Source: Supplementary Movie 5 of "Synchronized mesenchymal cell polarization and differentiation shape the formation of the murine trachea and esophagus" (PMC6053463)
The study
The authors measure the growing trachea of mouse embryos, from whole organ to single cells, and use knockout mice to test what the signalling protein Wnt5a, its receptor Ror2, smooth muscle and cartilage do in setting the length and width of the tube.

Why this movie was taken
It is part of the tests of tracheal smooth muscle function. Internal organs including the trachea were dissected from Wnt5a-/- embryos and control littermates (E11.5 in the results text, E12.5 in the methods), placed on a porous membrane at an air-liquid interface, cultured for 24 h, then imaged live every 1 s for 10 min. Images are greyscale; no fluorescent marker is mentioned. The file opens with a title card, "Peristalsis -Control-"; a later part is labelled "Peristalsis -Wnt5a KO-", so the two genotypes appear to be shown one after the other. The trachea is an epithelial tube surrounded by mesenchyme. No clock or scale is visible in the frames checked; playback speed is not stated.

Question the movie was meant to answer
Does the cultured trachea change diameter over time, by how much and how often, and is this the same or different in the two genotypes?

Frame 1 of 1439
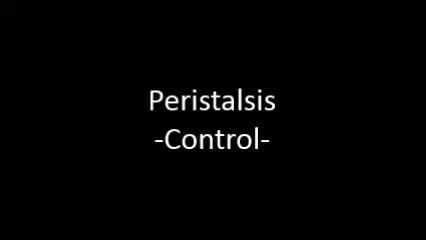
The embryonic mouse trachea is a fluid-filled epithelial tube wrapped in mesenchyme, and at this stage part of that mesenchyme is becoming smooth muscle. In the trachea the muscle forms mainly on the dorsal side, facing the esophagus, while the ventral and lateral mesenchyme later makes cartilage. In fetal airways studied elsewhere, young smooth muscle contracts spontaneously: calcium rises in coupled cells, myosin pulls on actin, and the tube narrows and then relaxes, often as a travelling wave that moves luminal fluid and stretches the wall. Such contractions do not need commands from the brain, so an explant can keep making them.

Wnt5a is a secreted signal that can act through the receptor Ror2 on mesenchymal cells, influencing their polarity and arrangement. The experiment asks whether losing it changes the trachea's contractions. Rhythmic narrowing would indicate working contractile muscle; its size and frequency can then be compared between genotypes, although diameter alone cannot separate muscle force from wall stiffness or luminal pressure.

No tissue is visible yet: the title card only announces the control, so the organ's contractile state is unknown. The word "Peristalsis" is the authors' label; a propagating constriction still has to be seen.

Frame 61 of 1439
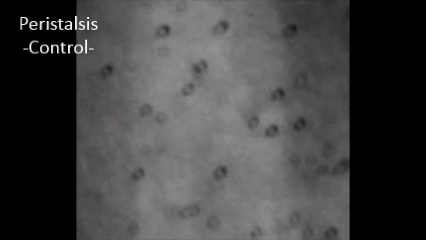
The control explant now comes into view as a tube with no obvious local constriction: a paler band runs lengthwise between two darker flanks, and its blurred borders stay roughly parallel. In transmitted light, the pale band is probably the lumen and its thin epithelium, where light crosses less tissue, while the flanks are thicker mesenchyme. No marker confirms this, and the smooth muscle itself cannot be picked out.

This is the first view of the tissue, so it cannot show whether the muscle is relaxed, holding steady tone or between contractions. An evenly narrowed tube could look the same. Contraction would bring the two borders toward each other and then let them part; a peristaltic wave would also shift that narrowing along the tube.

The scattered, similar-sized dark rings lie across band and flanks alike, so they are probably pores of the culture membrane rather than cells. If so, they give a fixed reference for separating true narrowing from drift of the whole organ.

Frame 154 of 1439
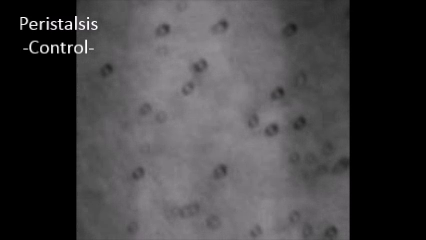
The control trachea holds its width through this interval. The pale band, probably the lumen and epithelium, keeps nearly the same borders with the flanking mesenchyme, and no narrowing starts, travels along the tube or relaxes. Any small shifts of these blurred borders are too slight to count as a contraction.

The dark rings move very slightly together along the tube's axis and keep their spacing, which fits pores in a drifting membrane and does not show the tissue shortening.

This steadiness means that any muscle is either quiet between contractions or holding constant tone, two states that look the same here. It does not show that the muscle is unable to contract: spontaneous contractions in fetal airways elsewhere are separated by pauses, and a brief or shallow one could be missed here. Because playback speed is unknown, the length of this quiet period cannot be given in seconds.

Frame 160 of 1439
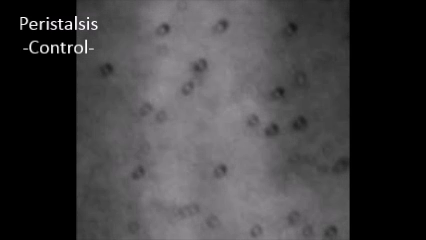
The control trachea now narrows, its first visible contraction. Both borders of the pale band, the probable lumen and epithelium, move inward, and one flank travels nearly twice as far as the other. The middle of the visible stretch is already about 15% narrower, while the membrane pores stay in place. The wall itself is therefore moving, not the whole organ drifting.

Smooth muscle is the likely motor: in fetal airways elsewhere, a calcium rise activates myosin, and gap-junction coupling lets neighbouring cells shorten together. Dorsal muscle can draw both side walls inward as it shortens across the tube; one side may be held more firmly. The flanks darken as they close in, as expected if mesenchyme is pulled into the light path, though a slight change in height or focus could add to this.

The narrowing begins just after the long hold and builds over a few playback frames, so the earlier stillness was a pause rather than an inability to contract. It is deepest in the middle and only about 5% toward either end of the visible stretch, but the levels start together and no travelling front is resolved, so peristalsis is not yet shown. Relaxation has still to be seen.

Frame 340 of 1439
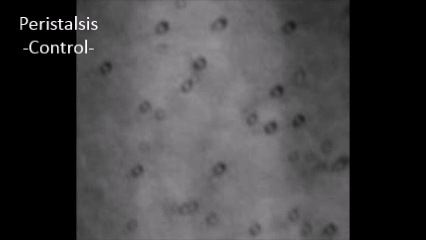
The control trachea first deepens its contraction, then relaxes, completing its first visible cycle of narrowing and reopening. The middle of the visible stretch closes by about 17% and holds near that for roughly ten playback frames. Both borders of the pale band, the probable lumen and epithelium, then move back outward, while the membrane pores keep their spacing and show only a slight shared drift. About half the lost width returns within some 20 frames of the hold, three quarters by frame 240 and about nine tenths by now.

Reopening therefore takes many more playback frames than narrowing did. As smooth muscle clears calcium and myosin is dephosphorylated, its tension fades. Muscle cannot push the tube open, so stretched mesenchyme and luminal fluid pressure probably restore the width. This reversal argues against permanent shrinkage or a lasting rise in tone.

The borders part along most of the visible length with no resolvable travelling front, so peristalsis remains unproven. No second contraction appears, and with one cycle, frequency cannot yet be estimated.

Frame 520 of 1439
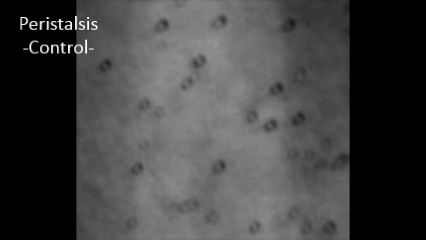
The control trachea finishes reopening and stays quiet. The pale band, its probable lumen and epithelium, widens by a last 2% or so in a slow creep and by now is back to its width before the contraction. The pores shift slightly together along the tube, as expected from continued drift of the membrane.

The wall has therefore settled into balance: residual muscle tone and elastic tissue on one side, luminal pressure on the other. In spontaneously active smooth muscle elsewhere, such pauses let calcium stores refill and excitability recover before the next contraction. That may be happening here, but calcium is not imaged.

The creep is smooth, with no dip as large as even a fifth of the first contraction, so a second contraction of any substance is unlikely in this interval. The control's activity so far looks like an isolated contraction with long rests on both sides, not a fast rhythm, and still shows no travelling wave.

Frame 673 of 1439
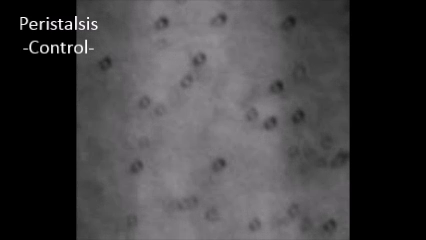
The control trachea stays in its open, resting state for nearly all of this interval, then starts a second contraction in its last few playback frames. Until then the borders of the pale band, its probable lumen and epithelium, hold almost the same separation, so the wall is balanced and the earlier slow reopening has finished.

At frame 673 both borders have moved inward together, narrowing the middle of the visible stretch by about 3-4%, several times the scatter of the resting width. The pores within the band stay as sharp as before, so a focus change is an unlikely explanation. Faint pores under the flanks lose contrast, as expected if mesenchyme is drawn over them. Muscle cells that have recovered their excitability are probably shortening again, although neither calcium nor muscle is labelled.

The narrowing is small so far and its final depth is not yet known. The long rest before it suggests a slow, repeating contraction cycle rather than a single isolated event.

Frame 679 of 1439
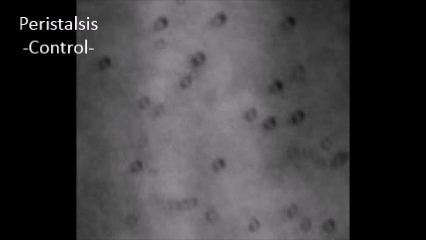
The control trachea's second contraction develops fully. Both borders of the pale band, its probable lumen and epithelium, move inward over a few playback frames and cut the width by about 14-20% in the middle of the visible stretch, much as before. The pores hold their spacing and barely shift, so neither focus nor drift explains the narrowing.

The same flank as in the first contraction again travels about twice as far as the other. Probably one side is more firmly held by neighbouring tissue or the membrane, so the same muscle tension displaces the freer wall more; uneven muscle force is also possible.

A similar size, speed and asymmetry after a long rest fits an excitable muscle that recovers and then recruits its coupled cells almost together. The two onsets lie about 515 playback frames apart, the first estimate of an interval, though two events do not establish a regular rhythm. The wall moves along most of the visible length, less toward both ends, with no resolved travelling front, so peristalsis remains unproven.

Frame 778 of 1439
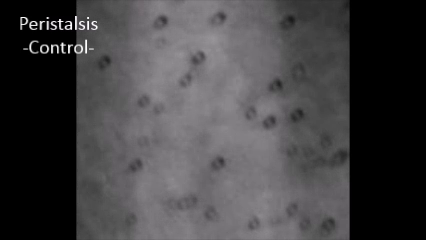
The control trachea relaxes again, completing a second cycle of narrowing and reopening. Both borders of the pale band, its probable lumen and epithelium, part while the pores keep their spacing. Most of the widening comes in the first few tens of playback frames and then slows to a creep, much like the first relaxation. Tension therefore falls much more slowly than it rose, as expected when muscle clears calcium and detaches myosin while stretched tissue and luminal fluid reopen the tube.

The flank that moved farther inward also moves farther back, so the asymmetry is reversible, which fits one wall being freer to move. Faint pores along the band's edge and under that flank regain contrast as the wall withdraws, so their earlier fading probably came from tissue thickening or shifting over them.

Two similar cycles show that the contractile machinery recovers and acts repeatably. The borders reopen along most of the visible length with no travelling front, so peristalsis is still unproven.

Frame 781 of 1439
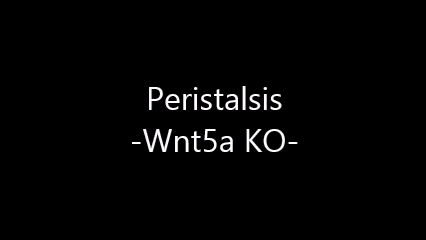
The control trachea's record ends with the tube about 85% of the way back from its second contraction. The title card now introduces the Wnt5a knockout, so no mutant tissue can be judged yet. The control leaves a benchmark of two contractions, each narrowing the middle of the visible tube by about 16%, quick to build and slow to relax, with a long rest between. If this part plays the full 10 min evenly, their onsets lie roughly 7 min apart; at one movie frame per 1 s image it would be nearer 8.6 min. Both pacings are assumptions.

Wnt5a loss could affect contraction in several ways. The study's 3D reconstructions (Supplementary Movie 3) show tracheal smooth muscle in Wnt5a-/- embryos, but its authors describe random cell alignment and a thicker layer. Such cells might pull less effectively around the tube, giving shallower or uneven narrowing; in Kcnj13 mutant tracheas, misaligned muscle goes with much weaker contractile force (PMC6052067). Poor maturation or excitability might instead make contractions rare or absent. With such long rests, a brief quiet spell in the mutant would not show a defect.

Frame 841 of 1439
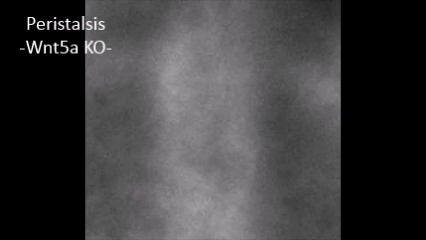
The Wnt5a-/- trachea comes into view as an open tube with no sharp local constriction: a broad pale band, again probably the lumen and thin epithelium, runs between darker flanks of thicker mesenchyme. So a lumen and a surrounding wall have still formed without Wnt5a. As a first view, it cannot tell whether the muscle is resting, holding tone or between contractions.

The band is mottled and one border is more diffuse than the other. This could reflect uneven wall thickness or folds, but softer focus could do the same, so I would not read it as disordered mesenchyme. Without a scale, its width cannot be compared with the control's as a Wnt5a effect.

The membrane pores that anchored the control readings are not distinguishable here, so a contraction must be recognised by the two borders moving toward each other; a shared shift would mean drift. The useful comparison is each tube's fractional narrowing against its own resting width.

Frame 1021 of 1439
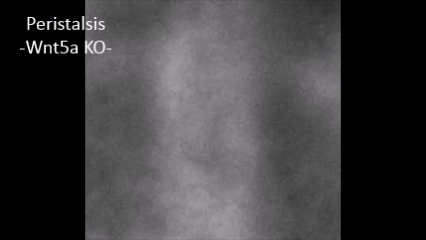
The Wnt5a-/- trachea keeps its diameter through this interval, but it is not still: it is tugged along its length at least twice. Near frames 856 and 976 the patches in the pale band, its probable lumen and epithelium, jump toward one end of the tube within about ten playback frames, by some 2-3% of the band's width, then slide partly back more slowly. The flanks move less than the band. Unequal movement and recoil mean the tissue is being deformed, which slow drift or a jolt to the stage would not do.

A quick pull with slower recoil resembles active muscle, but the source is not visible. It could be muscle in this trachea pulling along rather than around the tube, a contraction outside the field, or neighbouring esophagus, if it was left attached.

No tug narrows the tube by more than about 2%, so a contraction like the control's, narrowing by about 16% and reopening slowly, did not occur here. That does not yet point to a defect: 180 playback frames is well short of the roughly 515 between the control's two onsets.

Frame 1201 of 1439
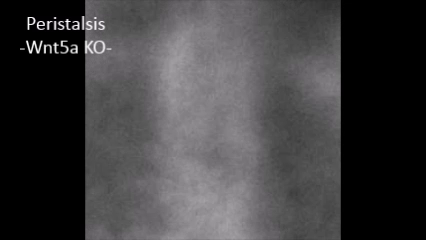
The Wnt5a-/- trachea is tugged lengthwise again but still does not narrow. Between about frames 1070 and 1093 the patches in the pale band, its probable lumen and epithelium, shift toward the same end as in the earlier tugs, by some 3-4% of the band's width, and then recoil only slightly. One flank moves far less than the band. The band also brightens near one end, as if tissue of different thickness were drawn into the light path. Around this event the explant creeps slowly the same way, which is probably drift.

A third tug in the same direction points to a repeating source of force, tracheal or neighbouring, so at least part of the explant is probably alive and contractile. The movie does not show which tissue pulls.

The borders stay within about 2-3% of their starting separation, so the control's pattern of narrowing and slow reopening is absent. This now covers about 360 playback frames, still shorter than the roughly 515 between the control's contractions, so a long rest in circumferential contraction remains possible. Weak coupling or misaligned muscle would also fit.

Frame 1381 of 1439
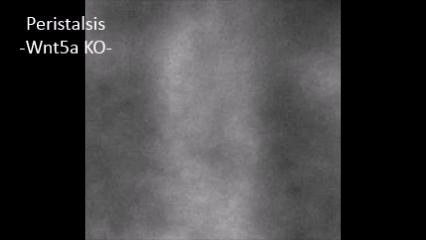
The Wnt5a-/- trachea makes its strongest lengthwise movement yet and still keeps its diameter. Between about frames 1246 and 1267 the pale band, its probable lumen and epithelium, is pulled toward the same end as before by some 4-5% of its width, then slides roughly half way back over the next 30 frames. The flanks follow only partly, so the tissue shears rather than drifting as one piece.

At the height of the tug the borders stand slightly farther apart, if they move at all, so this is not a small version of the control's narrowing. Muscle cells lying at random angles could convert some of their pull into lengthwise movement, but neighbouring esophagus or a contraction beyond the field could produce the same tug.

The tube has now gone about 540 playback frames without visible narrowing, just past the roughly 515 between the control's contractions. If both parts play at the same rate, a mutant with the control's strength and timing should have narrowed by now. Muscle is probably present: removing mesenchymal Wnt5a leaves dorsal smooth muscle actin in place (PMC12015613). Imaging the isolated trachea and depolarizing it with potassium would help test whether its own muscle can shorten.

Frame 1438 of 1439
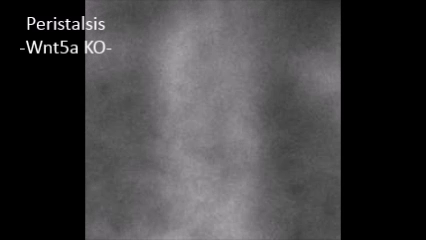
The Wnt5a-/- trachea ends its record without ever narrowing visibly. In this last stretch no further lengthwise tug appears; the patches in the pale band, its probable lumen and epithelium, and in the flanks only creep together along the tube, as in drift. The borders end within about 2-3% of their starting separation.

The mutant shows no narrowing for about 600 playback frames, against roughly 515 between the control's onsets. If each part instead spans 10 min, the mutant part plays faster, and its silence outlasts the control's roughly 7 min interval more clearly. Either way, control-like timing and strength should have produced a visible narrowing.

The control therefore narrowed twice by about 16%, and this mutant not at all, although its tissue was pulled lengthwise four times. This explant, or tissue attached to it, therefore probably stayed contractile, which argues against general poor health. What is missing is effective squeezing around the tube, perhaps because muscle is misaligned, poorly coupled or immature. One explant per genotype cannot separate these. No travelling constriction was resolved in either, so "peristalsis" remains the authors' label.

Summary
The embryonic trachea is an epithelial tube in mesenchyme, some of which becomes smooth muscle, mainly dorsally. Fetal airway muscle studied elsewhere contracts spontaneously through calcium-activated myosin and cell coupling; stretched tissue and luminal pressure then reopen the tube. Here, muscle and calcium are unlabelled, so muscle as the motor is inferred.

The control trachea rested until about frame 154, then narrowed within a few frames, reaching about 16% in the middle of the visible stretch at 163-172. It recovered about nine tenths of the lost width by 340 and all of it by 520. A second, similar narrowing began at about 671 and was nearly full by 679; the tube was about 85% recovered at 778. Membrane pores kept their spacing and drifted only slightly, so the wall itself moved. If the control part spans 10 min evenly, the onsets lie roughly 7 min apart; at one frame per 1 s image, nearer 8.6 min.

The Wnt5a-/- trachea, visible from 841, formed an open tube and held its diameter to within about 2-3% through 1438. Its tissue was nevertheless pulled lengthwise four times, peaking near 856, 976, 1090 and 1267.

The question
The movie answers partly. The control's diameter changes: the probable lumen and epithelium narrow by about 16% on average across the middle of the visible stretch, twice, and reopen each time. The onsets lie about 515 playback frames apart; one interval cannot establish a regular frequency. The mutant shows no such narrowing from 841 to 1438, about 600 frames, and one above about 3% should have been seen. These two explants therefore differ, as the authors state: the control repeats peristalsis and Wnt5a-/- fails. The movie does not show why, and each genotype has one explant. The mutant's lengthwise tugs suggest that some muscle there is active. Neither tube shows a resolved travelling constriction, so peristalsis itself is not demonstrated.

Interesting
First, the mutant tissue is tugged lengthwise (856, 976, 1090, 1267), with the pale band moving 2-5% of its width, more than the flanks, and recoiling to varying degrees; the resting control shows no jump of that size. Muscle pulling at random angles could cause this, since the authors describe random alignment in Wnt5a-/- trachea (Supplementary Movie 3). So could esophagus, if attached, or a contraction outside the field. Confidence is high in the movement, low in the cause. Imaging the trachea stripped of neighbouring tissue, with calcium in its muscle, would test this.

Second, the control narrows almost together along the visible tube, deepest in the middle, less at both ends, with a fast rise and slow recovery in both cycles. Coupled muscle may be recruited nearly at once, or a wave may cross this short field too fast to resolve. I am confident of the time asymmetry, not its cause. Whole-length calcium and diameter recordings, with a gap-junction blocker, would help.

Third, the same flank moves about twice as far as the other in both control contractions (160, 679). Uneven attachment or uneven muscle force could cause this. Confidence is high in the movement, low in the cause. Remounting the explant, then staining for smooth muscle actin, would test whether the asymmetry follows attachment or muscle.

